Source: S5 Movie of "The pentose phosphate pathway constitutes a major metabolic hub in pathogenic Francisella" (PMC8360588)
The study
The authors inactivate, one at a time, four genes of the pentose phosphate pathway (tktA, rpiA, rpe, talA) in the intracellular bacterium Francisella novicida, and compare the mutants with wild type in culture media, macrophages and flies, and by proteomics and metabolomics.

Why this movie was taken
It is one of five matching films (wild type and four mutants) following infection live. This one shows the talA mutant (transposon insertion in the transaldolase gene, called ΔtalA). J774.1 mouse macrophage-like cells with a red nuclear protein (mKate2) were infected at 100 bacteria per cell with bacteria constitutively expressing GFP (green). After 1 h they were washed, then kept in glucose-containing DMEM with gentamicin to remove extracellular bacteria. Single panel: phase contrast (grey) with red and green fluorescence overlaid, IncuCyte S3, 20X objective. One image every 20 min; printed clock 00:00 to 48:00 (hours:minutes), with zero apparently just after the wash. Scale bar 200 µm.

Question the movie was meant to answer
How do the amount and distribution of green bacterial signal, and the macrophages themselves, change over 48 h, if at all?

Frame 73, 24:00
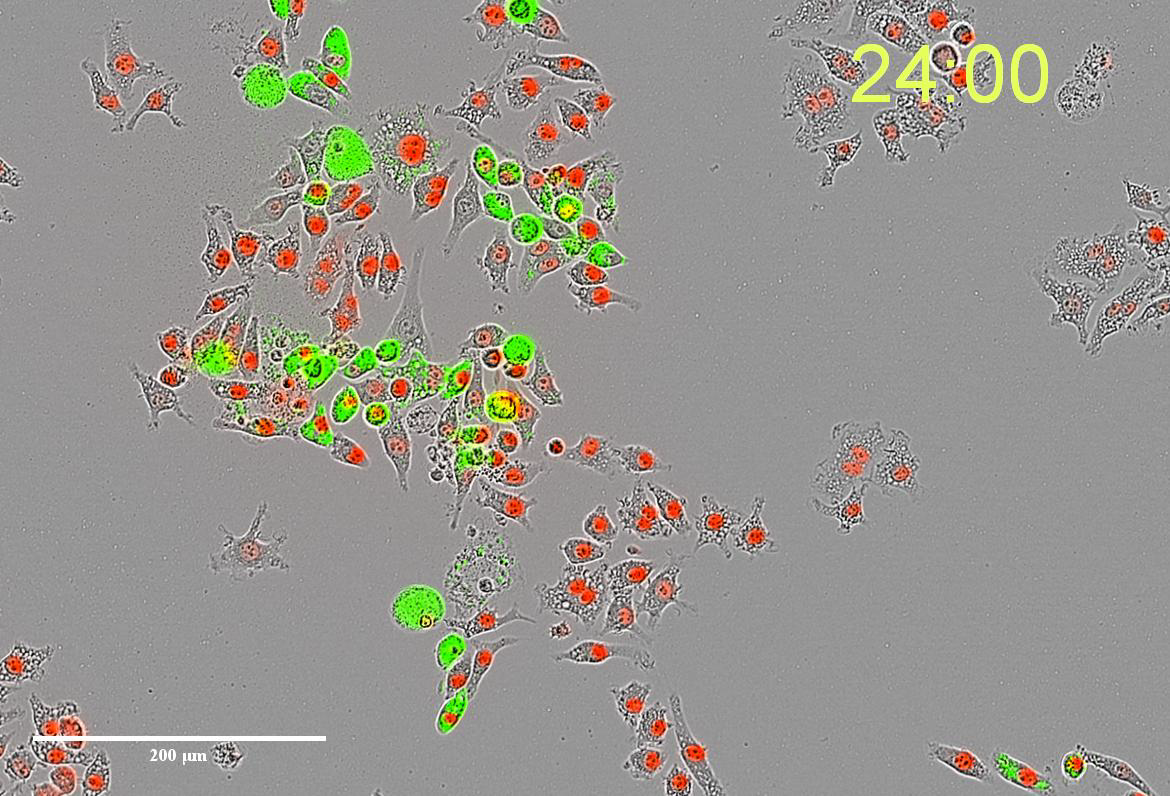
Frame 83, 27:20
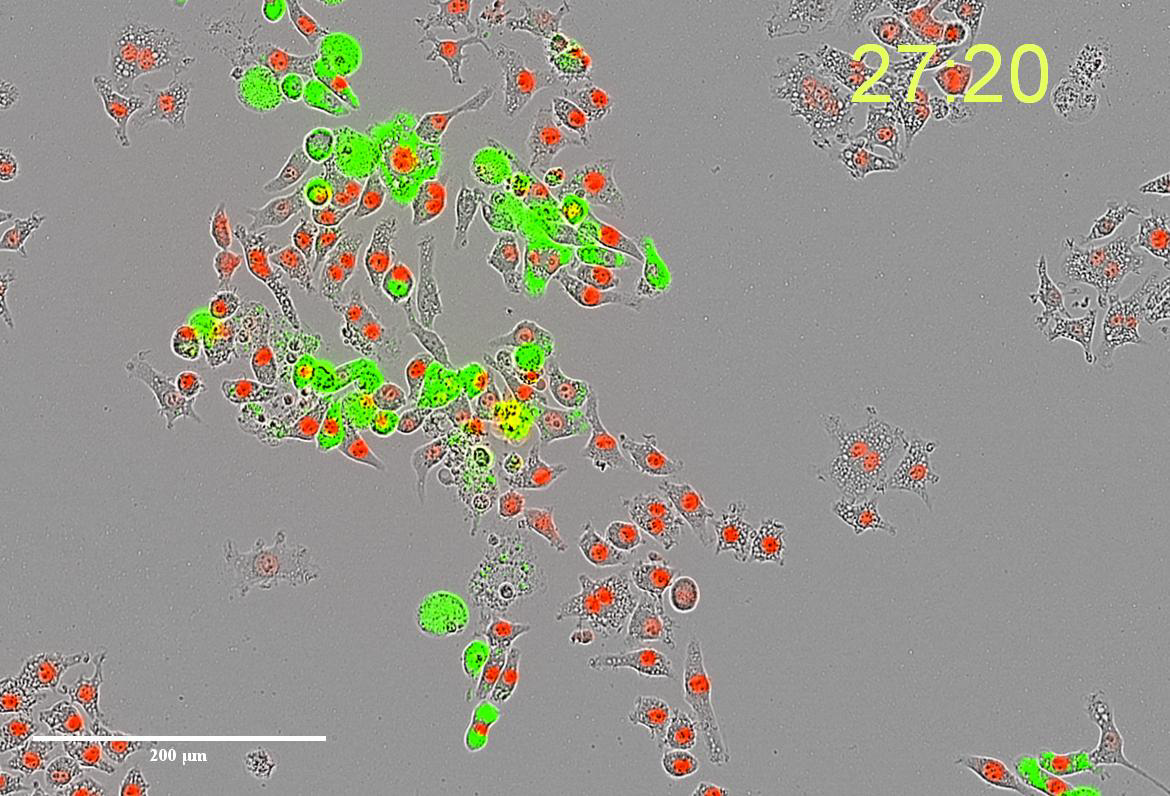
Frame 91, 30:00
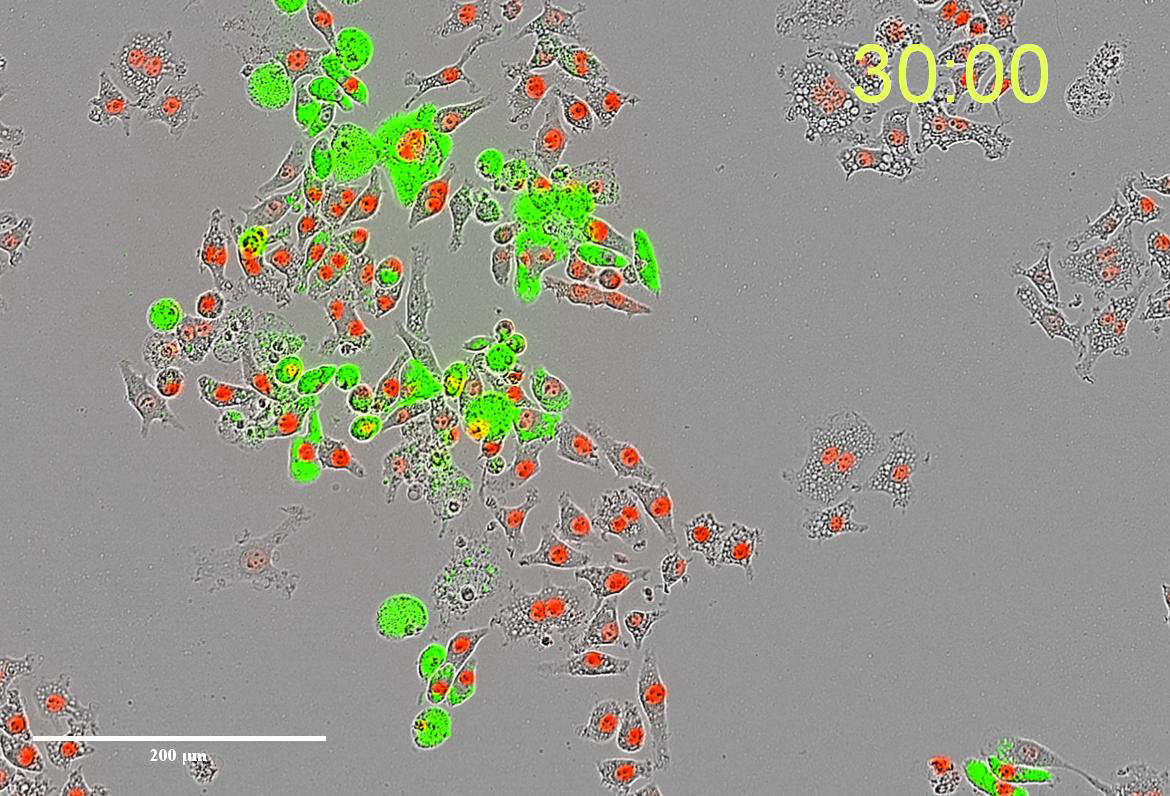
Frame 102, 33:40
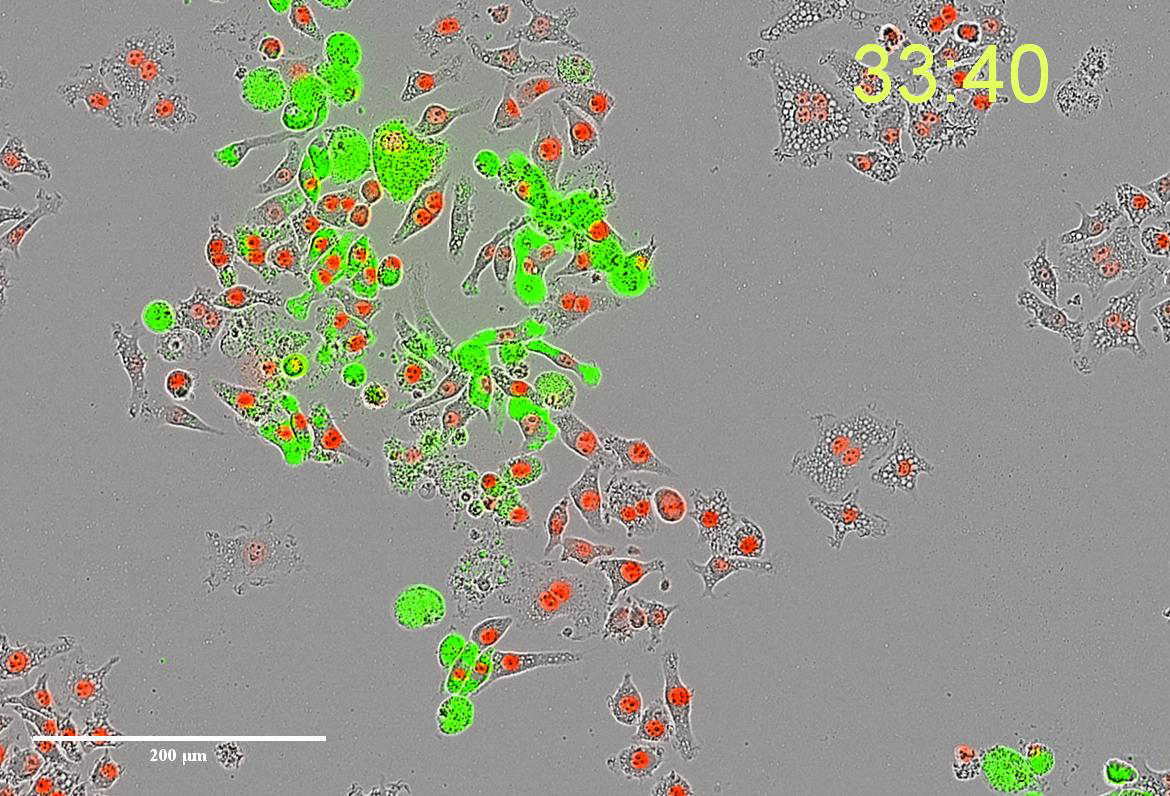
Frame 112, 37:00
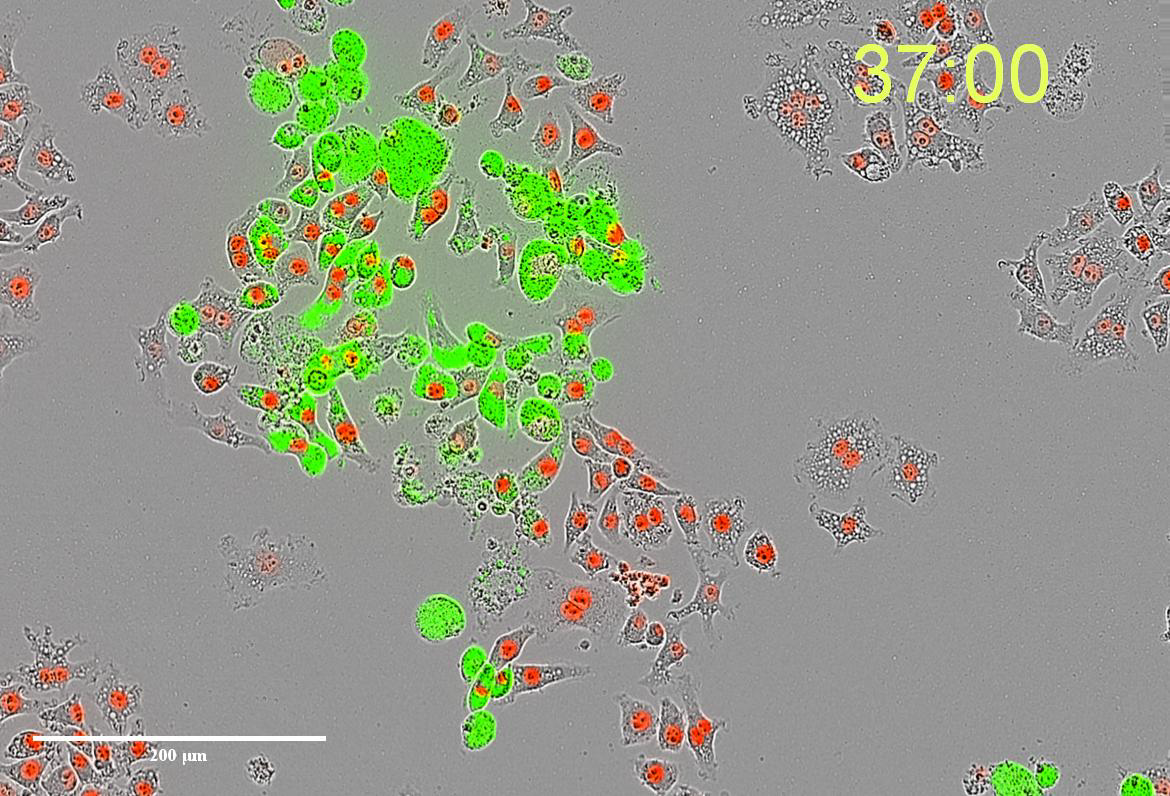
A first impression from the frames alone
Lightly loaded macrophages lyse, sometimes in the same 20 min as a touching or nearby cell. Seen: macrophages with only scattered GFP grains swell, show diffuse mKate2, lose it and become flat grainy ghosts at about 21:40, 28:40, 32:00, 38:00, 42:20 and 45:00. Filled hosts can stay intact for hours. At 28:40 a sparse cell fails in the same interval as the filled host it touches. Known: cytosolic Francisella DNA can activate AIM2. Inference: death follows bacterial lysis in the cytosol, or damage from a dying neighbour, rather than bacterial load. Load and time of death look poorly coupled.

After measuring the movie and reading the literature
Lightly infected macrophages also burst, often near infected neighbours
Macrophages with few or no visible bacteria do burst in these films, 14 of 21 of the dimmest ones within 40 um of a bright infected cell, but fuller cells burst at a higher rate, a slow background of such bursting occurs where almost no bacteria are visible, and same-moment pairs are not shown to exceed chance.

What could not be tested comes first: there is no membrane dye, inflammasome mutant or uninfected film, so cause of death and freedom from bacteria are not shown. My sorting of deaths was by eye and unblinded.

The reader saw lightly loaded macrophages swell, spill their red nuclear protein and flatten, sometimes with a neighbour. The six events are real. At 21:40 a vacuolated cell with grains collapses; at 28:40 a sparse and a filled cell side by side fail in one interval; at 42:20 a lightly loaded cell and a GFP-free one some 60 um away do the same. The others are there too.

Across five films I kept 37 lytic deaths with talA, 21 with wild type, 9 with rpiA, 6 with rpe and 1 with tktA. In talA and wild type 36 of 58 were not in filled cells, so low-load lysis is common. But low-load cells are also far more numerous. Per 1000 cell-hours, lysis rises from 4.6 to 15.5 to 37.3 with load in talA and from 3.5 to 21.6 to 50.3 in wild type. Load and death are therefore coupled, loosely for each cell. A background of GFP-free lysis (0.4 to 2.1) exists in the low-bacteria films, which partly meets the reader's refuting condition.

What survives is spatial. Of 21 dim deaths in talA and wild type, 14 lay within 40 um of a green body (9 of 11; 5 of 10), at about 20 per 1000 cell-hours against 1 to 2 farther away. This need not be killing by neighbours: 9 of those 14 show some green at a lower threshold, and only 5 of the 12 essentially GFP-free deaths were near. Infection spreading through a focus would do the same. Same-frame pairing is not shown (p=0.19); pairs within one hour are in excess (12 against 6.3, p=0.019), without correction for the several windows tried.

The paper reports bulk LDH, 55% talA, 45% wild type and 25% uninfected, and no link of death to load or neighbours in the text read or Fig 5. Its 45% for rpiA does not fit my low rpiA count. S5, S7 and S8 Figs could not be viewed. The nearest opened paper, PMC3633939, already ties AIM2 activation to bacterial number. I read this as a live view of known load-dependent death; the focal excess of dim deaths, in one field each of two strains, is the only lead.

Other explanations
1. True bystander lysis by a dying or loaded neighbour (about 15%). For: near rate 12 to 20 times the far rate; 12 close pairs within 1 h against 6.3. Against: only 5 of 12 essentially GFP-free deaths were within 40 um; same-frame pairing p=0.19; spread of infection through a focus predicts the same pattern.
2. AIM2 lysis independent of load, as the reader proposed (about 5% as sole account). For: 36 of 58 deaths not filled; filled cells can survive for hours. Against: risk rises with load. No inflammasome readout.
3. Background culture death alone (about 5%). For: rates far from green (1.0, 1.9) equal the low-bacteria films (0.4-2.1). Against: dim-or-none 21 deaths in 5258 cell-hours in talA+WT against 15 in 9732, one-sided p=0.004.
4. Artefact: mitosis also spreads mKate2 and explains most detector hits, but those cells divide; events kept end as ghosts.

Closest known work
Nearest opened: PMC3633939 (passages): novicida lysis in the cytosol activates AIM2, and activation depends on the number of bacteria that invade, escape and replicate; bulk and fixed-cell counts in bone-marrow macrophages. Same: death depends on load. Different: no live load per dying cell, no neighbour analysis in the passages read. PMC2775408 (passages): death correlates with burden; Fas pathway, bulk. PMC8360588 (source, opened): bulk LDH. Not opened: PMC4786427 (abstract opening: Francisella passes between macrophages, a route to infect neighbours), PMC7304631 (model of host-cell rupture as a random event), PMC12916272 (reference list only: vesicle spread of gasdermin pores, not Francisella). Left as new: live rates by load and the focal excess among dim cells, in one field per strain.

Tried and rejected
Not possible here: propidium iodide, AIM2 or gasdermin D loss, mock-infected films (no uninfected or fpi movie). Not done: blinded recount, shuffle matched for cell density, strict-threshold denominators for the nearness rates. Same-frame pairing: not beyond chance at 40 um in talA, WT or pooled; rpiA and rpe show no significant pairing. A first nucleus-sized detector (691 tracks) was dropped; a check gave no output and a check failed on syntax. Left out: mitoses, apoptotic debris, ambiguous red cells. Limits: candidates before frame 30 not reviewed in talA and rpiA; dim-nucleus deaths missed; nuclei counted as cells, so multinucleate cells and corpses that keep red inflate denominators; all deaths over cell-hours after 20 h; GFP glow may add false green; one field per strain.

